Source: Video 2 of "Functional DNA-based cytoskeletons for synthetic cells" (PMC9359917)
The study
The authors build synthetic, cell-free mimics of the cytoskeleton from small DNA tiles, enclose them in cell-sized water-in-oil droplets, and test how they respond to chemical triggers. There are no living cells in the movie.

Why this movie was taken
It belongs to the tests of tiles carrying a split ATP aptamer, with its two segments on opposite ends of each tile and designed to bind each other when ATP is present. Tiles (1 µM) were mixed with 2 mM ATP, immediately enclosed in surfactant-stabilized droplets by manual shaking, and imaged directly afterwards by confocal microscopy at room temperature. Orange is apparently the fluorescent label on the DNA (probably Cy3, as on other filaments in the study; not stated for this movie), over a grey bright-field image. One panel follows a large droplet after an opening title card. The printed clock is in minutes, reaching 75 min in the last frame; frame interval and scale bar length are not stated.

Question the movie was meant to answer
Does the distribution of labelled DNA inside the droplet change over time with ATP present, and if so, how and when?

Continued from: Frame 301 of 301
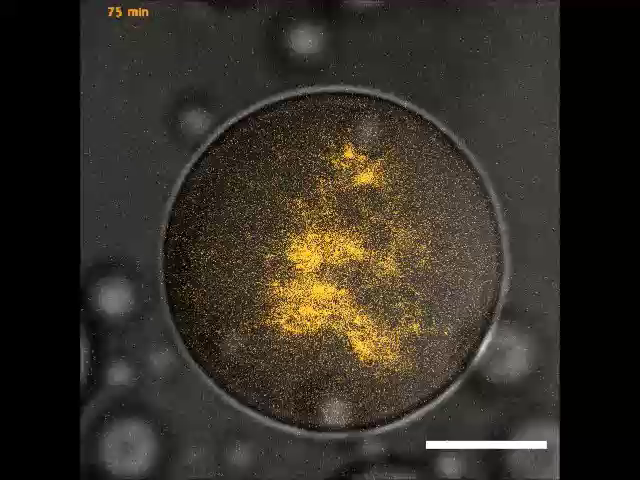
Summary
The system is a cell-free cytoskeleton mimic. ATP should bridge split-aptamer ends, joining DNA tiles into filaments by binding alone, without enzymatic turnover or motors. At 0 min the labelled DNA fills the droplet lumen as a grainy haze with some denser patches, so some assembly probably preceded imaging. A bright cluster appears at 3–4 min and is lost again by 6–7 min; lasting, larger clusters follow from about 8–11 min. By about 18 min a loose mass drifts as one body while other clusters remain separate. Label keeps gathering until about 35 min, with a clear gain between 30 and 34 min. From about 32 to 43 min, two lobes and a far arm keep a recognisable arrangement and partly move together, indicating a connected mesh. The mesh then mostly rearranges, and more slowly: it folds into a broad mass over 58–60 min, reopens from about 65 min, and ends at 75 min as a C-shaped core with an outer cluster whose link is uncertain. Its width suggests bundled or entangled filaments, though single filaments are never resolved. Dispersed label persists, and the rim is never visibly enriched.

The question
Yes, the labelled DNA redistributes with ATP present. Scattered haze (frame 121, 0 min) becomes discrete clusters by about 11 min (frame 149), a loose mass plus separate clusters by about 18 min (frame 166) and a larger connected network by 36–43 min (frames 208–226). Frames 276 and 301 (64 and 75 min) show that the network persists while changing shape. The share of label in clearly bright assemblies rises from under a tenth to roughly a sixth at 11 min, a quarter at 17 min and two fifths at 35 min, then nearly levels off; the exact shares depend on the brightness chosen, but the order and timing do not. The haze between assemblies thins meanwhile. The signal of the whole section stays within about a tenth, so bleaching or label entering the section does not explain this. The movie answers whether and roughly when clearly, but how only partly. It cannot show that ATP is required, or distinguish end-to-end polymerization from bundling or aggregation, because there is no ATP-free droplet and filaments are unresolved. None of the companion movies I looked at is an ATP-free version of this droplet.

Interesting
The lobes touch, part and enclose pores without rounding up (45–49 and 60–68 min). This suggests a gel-like mesh rather than a liquid condensate; I am moderately confident. Photobleaching recovery and three-dimensional imaging could test it.

Large parts of the mesh move within a minute although the system has no motors; near 18 min a whole mass shifts by about a third of the scale bar in half a minute. Thermal motion may bend slender bundles, but bodies this large should diffuse slowly, so internal flow is probably the main carrier. The droplet does not visibly shrink, so strong evaporation is unlikely to drive it. Confidence is moderate, because the scale is unstated. The layout also persists longer as the mesh grows, which fits more contacts and drag, or a flow that dies down. Inert tracer beads in tile-free and tile-containing droplets would separate these causes.

The assemblies look much wider than single tile filaments, although the aptamers are designed for end-to-end joining. In the study's toehold-filament movie, droplets stay evenly filled with short, separate strands, and its movie of filaments with nucleolin and ATP aptamers shows branched clusters like these, so clustering may go with the aptamer design; the conditions may differ, so this is only a lead. In other work, DNA-tile filaments were about 14.5 nm thick and bundled when crowders were added (PMC9134502), while encapsulated DNA nanotubes also bundled in droplets, perhaps through unintended contacts or confinement (PMC8196065). Side-by-side sticking, entanglement or non-specific aggregation could explain the width here; which one is uncertain. Electron or super-resolution microscopy, with ATP-free, GTP and mutated-aptamer controls and varied magnesium (which ATP also binds), would help distinguish them.

